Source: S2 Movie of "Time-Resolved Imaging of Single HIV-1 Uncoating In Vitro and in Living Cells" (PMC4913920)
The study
The authors label the HIV-1 capsid, the protein shell around the viral genome, without altering the capsid protein (CA). They package into virions a fluorescent, oligomeric form of the CA-binding host protein cyclophilin A (CypA-DsRed), and use it to study single viral cores in vitro and in living cells.

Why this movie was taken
It belongs to the in vitro tests of the marker. No cells are filmed. Pseudoviruses (produced in HEK293T/17 cells) were bound to a glass coverslip, their membrane was permeabilized with the detergent Triton X-100, and they were incubated at 37°C. Red is CypA-DsRed, the capsid marker; green is integrase-sfGFP (IN-sfGFP), a marker of the viral nucleoprotein complex inside the capsid; yellow is overlap of the two. There is one panel, a merge of both channels. The caption does not state the CA genotype (presumably wild type). The printed clock runs from 0.0 to 45.0 min; the exact delay between permeabilization and 0.0 min is not stated. Scale bar 5 µm.

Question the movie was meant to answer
How do the CypA-DsRed and IN-sfGFP signals of single particles behave over time at 37°C after the viral membrane is permeabilized?

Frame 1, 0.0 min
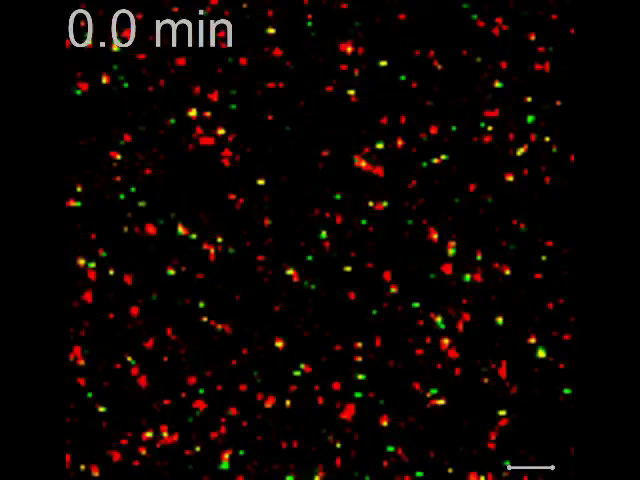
The mature HIV-1 core is a cone of roughly 1,500 CA proteins, arranged as hexamers and pentamers, enclosing the RNA genome with reverse transcriptase and integrase. Host cyclophilin A binds an exposed loop on CA. Because DsRed is a tetramer, CypA-DsRed can grip several CA subunits at once, so it should stay on an assembled lattice and leave as CA does. IN-sfGFP reports the nucleoprotein complex inside. Triton strips the viral membrane, removing the barrier that retains unbound CypA-DsRed and exposing the core to dilute buffer at 37°C, with no cellular factors present. The experiment asks how long each lattice holds, and whether the complex stays behind once it fails.

At the first time point, many particles carry CypA-DsRed, and a sizeable subset carries IN-sfGFP with it, as expected for labelled cores still holding capsid. Many others show CypA-DsRed alone; these may be virions with too little IN-sfGFP to detect, or vesicles from the producer cells. IN-sfGFP-only particles could have packaged little CypA-DsRed, or already lost it, since the delay after permeabilization is unknown. Some brighter, larger patches are probably clustered particles. One frame cannot separate bound marker from marker still trapped behind intact membrane.

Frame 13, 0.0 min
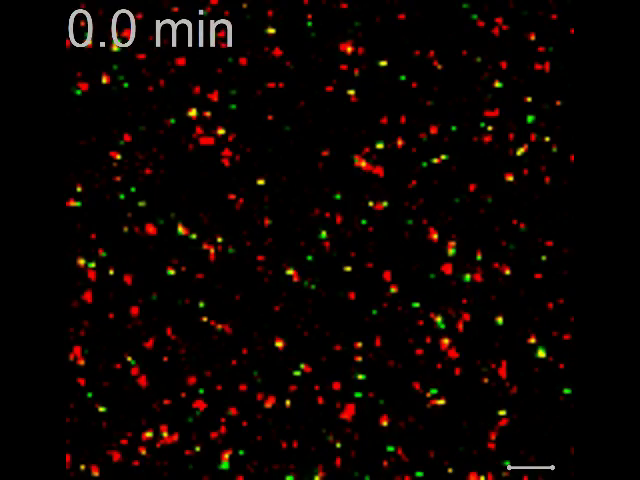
The cores show no change here: the printed clock still reads 0.0 min, and the particles keep the same positions and the same CypA-DsRed and IN-sfGFP signals. This is most likely the first time point held on screen, so it cannot be taken as evidence that capsids are stable after permeabilization.

It does fix the starting state against which each core can be judged. If a lattice later falls apart, a particle carrying both markers should lose CypA-DsRed while its IN-sfGFP stays in place, provided the nucleoprotein complex remains attached to the glass. Losing both together would instead suggest that the whole core detached or that its contents escaped as well.

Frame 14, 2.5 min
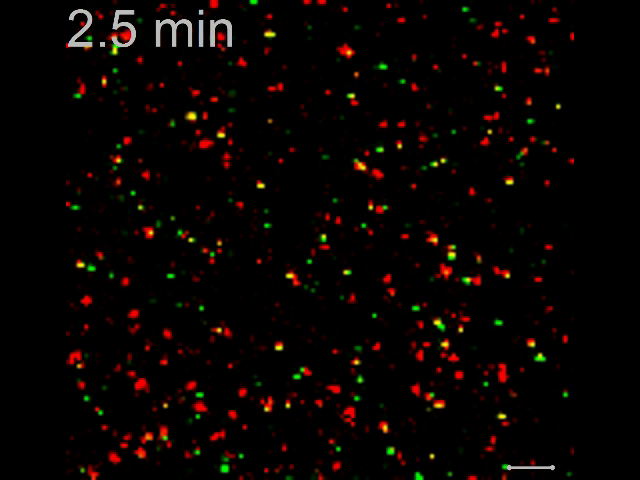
Some cores have already lost their capsid marker within 2.5 min, while the complex inside stays on the glass. Of about 70 particles that carried both markers, nine now show IN-sfGFP alone, at the same place relative to their neighbours. They are scattered over the field: one near the left edge, one just above and left of centre, one below centre and one in the right half are clear examples. Nearby double-labelled particles keep both signals, so bleaching, which should dim all of them together, is an unlikely cause.

The simplest reading is that the least stable lattices, perhaps incompletely closed or already damaged, came apart first, releasing CA with its bound CypA-DsRed. In another in vitro assay many capsids were leaky from the start, and some closed ones opened within a minute [PMC6039174]. Membrane opening that freed CypA-DsRed not held on a lattice could look the same, and the gap between frames hides whether the loss was abrupt. Retained IN-sfGFP argues against whole-core detachment for these particles.

Many CypA-DsRed-only particles also persist. If their membranes are open, something still holds the marker, but intact vesicles remain possible.

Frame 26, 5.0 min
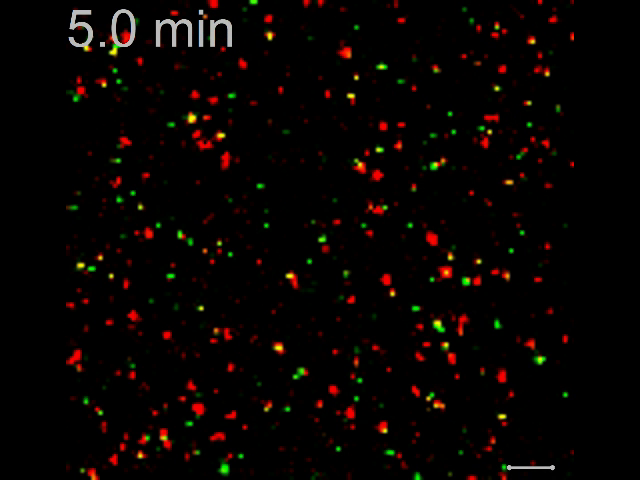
More cores lose their capsid marker between 2.5 and 5 min, so lattices are failing one by one over several minutes, not together in one early burst. Particles in the upper left, above and left of centre, and below centre that carried both markers at 2.5 min now show IN-sfGFP alone in place. Most double-labelled neighbours still hold both, so each core probably fails at its own time, perhaps set by defects in its lattice.

Many CypA-DsRed-only particles have also dimmed or disappeared, and they fall faster than the double-labelled ones. They may be cores without detectable IN-sfGFP losing CA, or vesicles being permeabilized or detaching. At least two double-labelled particles lost both signals, which fits detachment or escape of the complex along with the capsid.

Several particles, mostly in the left half, that showed only IN-sfGFP at 2.5 min now also show CypA-DsRed. Capsids are unlikely to reassemble in dilute buffer, so this probably reflects particles landing or small focus or alignment shifts. A loss seen in one frame is therefore weaker evidence of uncoating than one that lasts.

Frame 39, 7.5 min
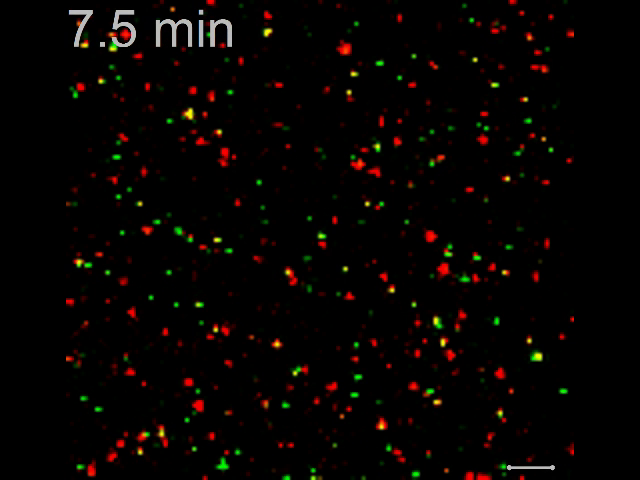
Capsid loss continues core by core and quickens slightly: the field loses nearly a fifth of its CypA-DsRed signal between 5 and 7.5 min, somewhat more than in either earlier interval. A particle near the left edge in the lower half and another in the upper right that carried both markers now show IN-sfGFP alone, consistent with CA and its bound CypA-DsRed leaving while the nucleoprotein complex stays attached. Many double-labelled neighbours keep both signals, so their lattices have probably held through 7.5 min.

The larger decline is among CypA-DsRed-only particles: several in the lower left and upper left have shrunk or faded. Partial dimming could mean that a clump loses some of its cores or vesicles while others persist, though bleaching or focus may contribute.

Some changes run the other way. A few IN-sfGFP particles gain CypA-DsRed signal, and a large CypA-DsRed patch right of centre loses the IN-sfGFP at its middle. With the field also shifting slightly, some apparent gains and losses are probably focus or alignment effects, so only losses that persist should count as uncoating.

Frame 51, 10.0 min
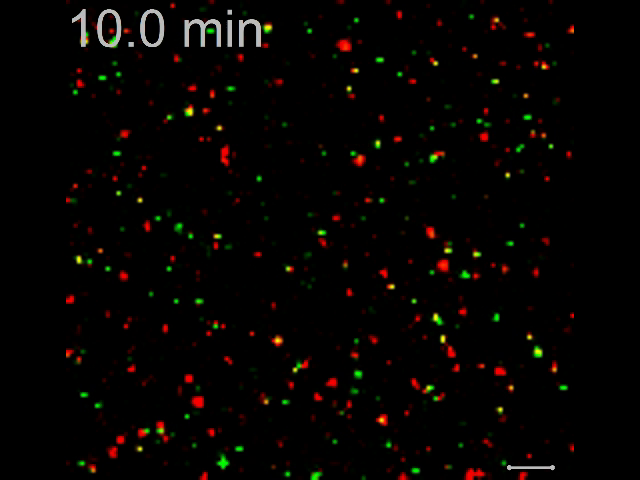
Capsids keep failing one at a time at 10 min, while the more durable cores hold. By now the field's CypA-DsRed signal has fallen to about half of its starting value, whereas most IN-sfGFP remains. A double-labelled particle in the upper left now shows IN-sfGFP alone, as does one left of centre that had already dimmed in CypA-DsRed. Both fit CA leaving from an attached nucleoprotein complex, and the stepwise fading of the second allows a slow or staged loss. About two thirds of the particles that began with both markers still carry CypA-DsRed.

CypA-DsRed-only particles are again the larger loss: several in the left half and centre have shrunk or vanished. Triton usually opens membranes quickly, so loss this late is more likely slow release from lattices than simple escape of trapped marker, though late vesicle opening or detachment remains possible.

A core near the centre does the opposite, keeping CypA-DsRed while its IN-sfGFP dims. That is not uncoating; the complex may have escaped a breached shell, but a single frame cannot exclude a change in focus.

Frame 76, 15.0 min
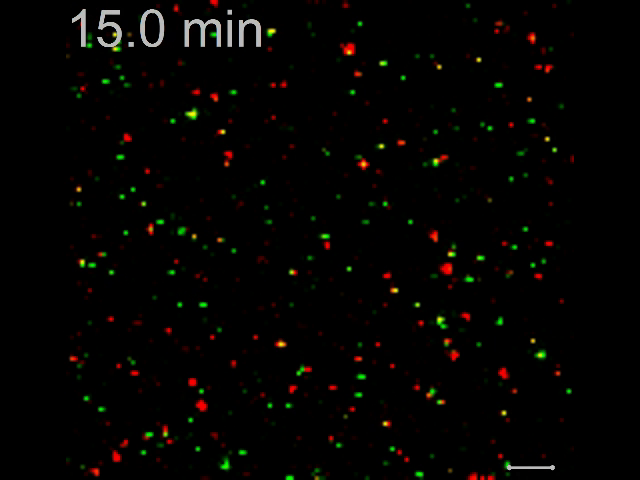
Capsids continue to fail one by one, and CypA-DsRed loss is now broader: the field loses about a seventh of its signal between 10 and 12.5 min and nearly a quarter between 12.5 and 15 min. Several particles that carried both markers now show IN-sfGFP alone, including one near the top just right of the midline and one in the upper right that lost CypA-DsRed by 12.5 min. This is consistent with CA leaving an attached nucleoprotein complex. Several double-labelled cores in the lower half hold both markers, so some lattices have probably lasted 15 min.

CypA-DsRed-only particles fall most: many small ones vanish and an elongated cluster in the upper left shrinks, while some large ones persist. Because IN-sfGFP spots remain bright nearby, general defocus is an incomplete explanation; the loss may combine slow CA release, detachment and DsRed bleaching.

IN-sfGFP now appears inside two large CypA-DsRed patches in the upper half, and it has also returned to the core near the centre that dimmed at 10 min. Such dimming therefore need not mean that the complex escaped.

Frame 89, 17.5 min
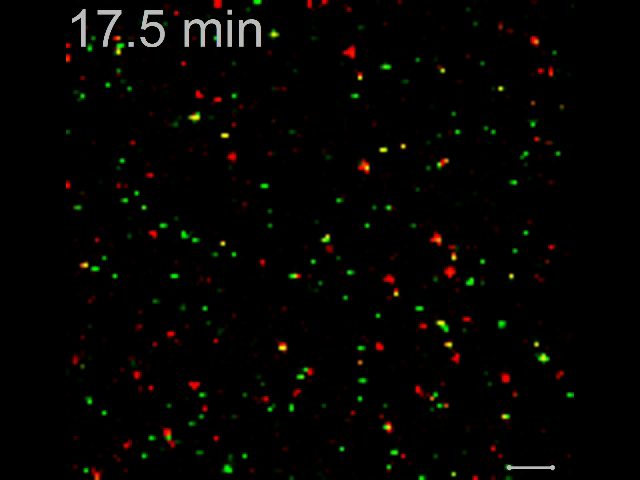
Cores are still losing their capsid marker one at a time at 17.5 min, so lattice lifetimes are broadly spread: only about half of the particles that began with both markers still carry CypA-DsRed. Scattered particles that carried both at 15 min now show mainly or only IN-sfGFP in place: one near the left edge, one in the lower left, two right of centre and one near the top. This fits CA leaving with CypA-DsRed while the nucleoprotein complex stays attached. One of those right of centre still keeps a little CypA-DsRed, so its loss is not a single clean step. Others, including several in the lower right, still hold both markers.

CypA-DsRed-only particles decline too, and now some large ones fail: one at the lower left disappears and another at the upper left shrinks. Detachment or staged loss from clustered particles could explain this.

At least two double-labelled particles lose both signals, so not every complex stays behind. IN-sfGFP also vanishes from the large CypA-DsRed patch at the top of the field where it had appeared by 15 min, while a few other particles gain a marker. Such reversals probably reflect focus or alignment rather than core opening.

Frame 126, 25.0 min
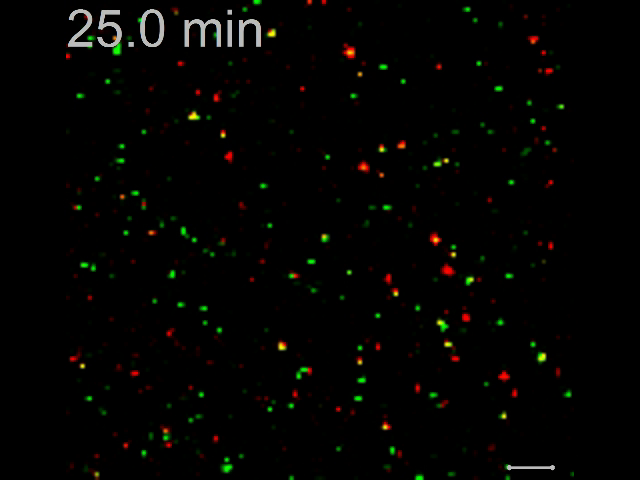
By 25 min few labelled cores are still losing capsid, suggesting that the weaker lattices have mostly gone and a tougher set remains. Several particles that carried both markers keep only IN-sfGFP: one near the top right and one right of centre lose CypA-DsRed by 20 min and do not regain it, and one near the left edge follows between 20 and 25 min. These sustained losses fit CA leaving an attached nucleoprotein complex. Bright double-labelled particles in the upper left, lower centre and lower right persist, though some could be clusters or unopened virions.

CypA-DsRed-only particles keep thinning, and a large one at the lower left is gone by 20 min; slow CA release, detachment or bleaching could explain this.

Reversals set the error: one lower-right particle loses CypA-DsRed at 20 min and regains it by 22.5 min, while another does so with IN-sfGFP. IN-sfGFP also returns to the large upper-central patch, supporting focus or alignment as the cause there.

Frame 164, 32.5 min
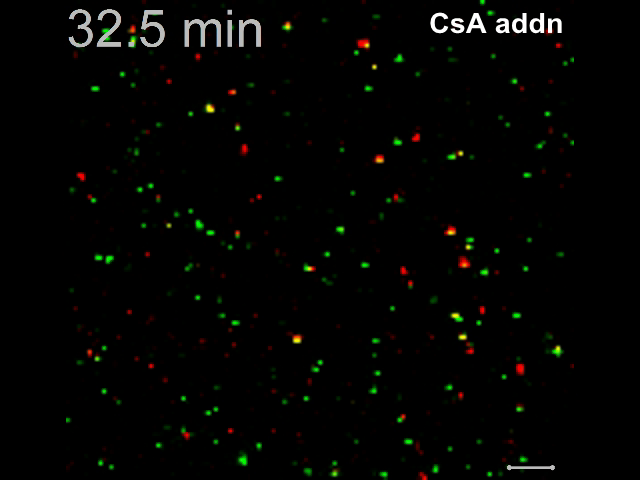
Cyclosporin A (CsA) is labelled as added at 30.0 min, so CypA-DsRed can now leave a core in two ways: with departing CA, or by drug displacement. CsA is known to occupy the CypA pocket that grips the CA loop. Before it, slow capsid loss continued: one double-labelled core below centre dimmed in CypA-DsRed by 27.5 min and was gone by 30, and the whole field lost only a few percent per interval.

Between 30 and 32.5 min CypA-DsRed steps down by about a fifth while IN-sfGFP hardly changes, which fits displacement better than a general focus change. Most of the drop comes from CypA-DsRed-only particles, including a large one near the top right. A core above and right of centre and another left of the midline in the lower half also keep only IN-sfGFP. The field jumped about 1.7 µm in this interval, as fluid addition might cause. Spontaneous uncoating could contribute, and from here CypA-DsRed loss alone no longer proves that CA has left.

Bright double-labelled particles in the upper left, lower centre and right persist. In this study's companion saponin movie, CsA removed about three quarters of CypA-DsRed by the next image, so intact membranes that exclude the drug's target from the buffer's reach, or marker held in clusters, are likelier here than tight binding to open cores.

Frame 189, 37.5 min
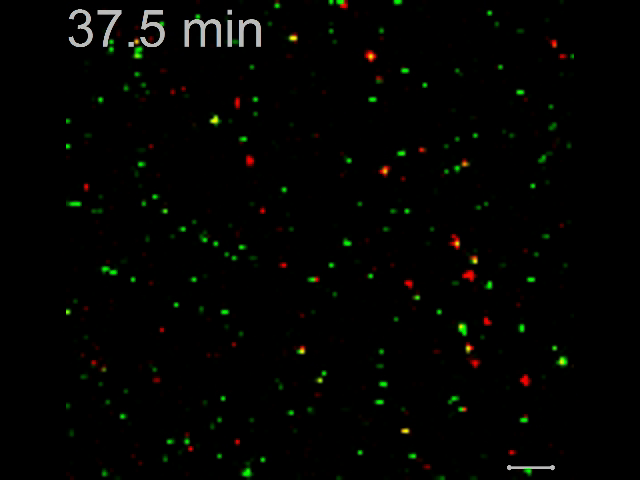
After the step that followed CsA, CypA-DsRed release slows again: the field loses only about a tenth more between 32.5 and 37.5 min, so the drug has already removed most of what it can reach quickly. One double-labelled particle in the upper left fades gradually in CypA-DsRed, from before the first CsA image to near background at 37.5 min, while keeping its IN-sfGFP. That gradual course fits progressive CA loss or slow displacement from several subunits. Some faint CypA-DsRed-only particles have also gone. Displacement by CsA and loss of CA remain indistinguishable here, and bleaching may contribute.

Several bright particles, mostly in the right half, still hold CypA-DsRed, as does the bright double-labelled one in the upper left. Unopened virions or vesicles could account for this: in infected cells CsA strips CypA-DsRed from exposed cores but not from intact virions [PMC7693591]. A tetramer must release several CA contacts at once, so avidity on a surviving lattice remains an alternative.

A CypA-DsRed spot that appeared beside two IN-sfGFP particles above and right of centre at 32.5 min is gone by 35, and a particle right of centre brightens in CypA-DsRed at 35 min, then shows mainly IN-sfGFP at 37.5. Such one-frame changes are not displacement.

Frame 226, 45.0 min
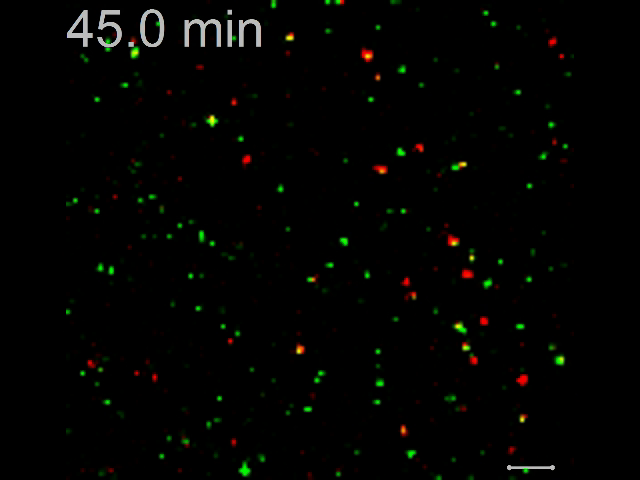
By 45 min, 15 min after the CsA label appeared, CypA-DsRed loss has levelled off: total signal has stayed flat since 37.5 min, leaving a resistant set of particles. Bright double-labelled particles in the upper left, upper centre, lower centre and lower right persist, as do large CypA-DsRed-only ones on the right. About a quarter of the particles that began with both markers still carry CypA-DsRed. The drug therefore acted as one partial step soon after addition, and then stopped. The marker that remains is probably shielded inside unopened virions or vesicles, since CsA spares intact virions in infected cells [PMC7693591]; avidity on surviving lattices is less likely but cannot be excluded from this movie.

Single-particle changes now run both ways. A lower-right IN-sfGFP particle acquires CypA-DsRed at 45 min, one on the left does so only briefly at 42.5, and one below centre shows CypA-DsRed at 37.5 min and not at 40. These flickers probably come from focus or alignment, and few lasting losses stand out above them. The bright upper-left particle keeps both markers throughout.

Many nucleoprotein complexes remain on the glass without detectable capsid marker.

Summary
HIV-1 cores are CA lattices enclosing a nucleoprotein complex. Tetrameric CypA-DsRed should bind several CA subunits and leave as the lattice disassembles, while IN-sfGFP reports the complex. At 0.0 min many particles carry CypA-DsRed, some with IN-sfGFP. By 2.5 to 5 min, individual double-labelled particles become IN-sfGFP-only in place while neighbours keep both. This one-by-one loss continues: the field's CypA-DsRed signal halves by about 10 min, and about half of about 70 initial double-labelled particles have lost it by 15 to 17.5 min. From 20 to 27.5 min loss nearly stops, with over a third of them still labelled. IN-sfGFP persists on most, suggesting that lattices fail independently, with broadly spread lifetimes, and often leave the complex attached to the glass.

Cyclosporin A (CsA) is labelled as added at 30.0 min. By 32.5 min CypA-DsRed drops by about a fifth, after losing only a few percent per interval, while IN-sfGFP hardly changes. Most of this comes from CypA-DsRed-only particles. Loss then slows and stops by 37.5 min, leaving a bright set, about a quarter of the initial double-labelled particles, that holds both markers to the last frames (47.5 min). A few particles lost both markers, and brief reversals show that focus or alignment limits single-particle readings.

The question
The movie answers it partly. Single particles lose CypA-DsRed at different times while many keep IN-sfGFP: the 0.0, 5.0, 15.0 and 25.0 min frames show CypA-DsRed falling far more than IN-sfGFP. Losses sustained across frames are the strongest evidence, and fit uncoating with the complex retained. The time scale is of the same order as the 8 min capsid-opening half-life measured by another in vitro method [PMC6039174].

It does not show that CA itself leaves. Bleaching, detachment, late membrane opening and focus changes contribute uncertainly, and CsA confounds the frames after 30.0 min. The 2.5 min sampling cannot tell abrupt loss from fast gradual loss.

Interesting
1. CsA removes little here. In the companion saponin movie, with CsA given within about two minutes of permeabilization, roughly three quarters of CypA-DsRed goes by the next image. Here most displaceable marker may already have left with CA by 30 min, and what resists is probably inside intact membranes, since CsA spares intact virions in cells [PMC7693591]. Avidity on surviving lattices is the alternative. Detergent and timing differ between the two movies. Add CsA at several times after Triton, with a membrane-integrity dye, and stain for CA afterwards.

2. Nucleoprotein complexes stay on the glass for many minutes after losing CypA-DsRed. They may bind the glass directly, or residual CA may hold them. I am fairly sure of the retention, but not of the mechanism. Stain the same particles for CA, label the RNA, and vary the coverslip coating.

3. The particles that still hold CypA-DsRed at the end were mostly among the brighter ones at the start. The right half keeps more of the remaining signal, although both halves began nearly equal, but the difference in particle number is small (about 20 against 13). Clusters may simply take longer to lose all their marker, or may shield it; uneven flow, detergent access or illumination could explain the location. Confidence is low for biology and moderate for the brightness pattern. Repeat with sparse particles, other fields and fixed-virion bleaching controls, relating lifetime to starting intensity.

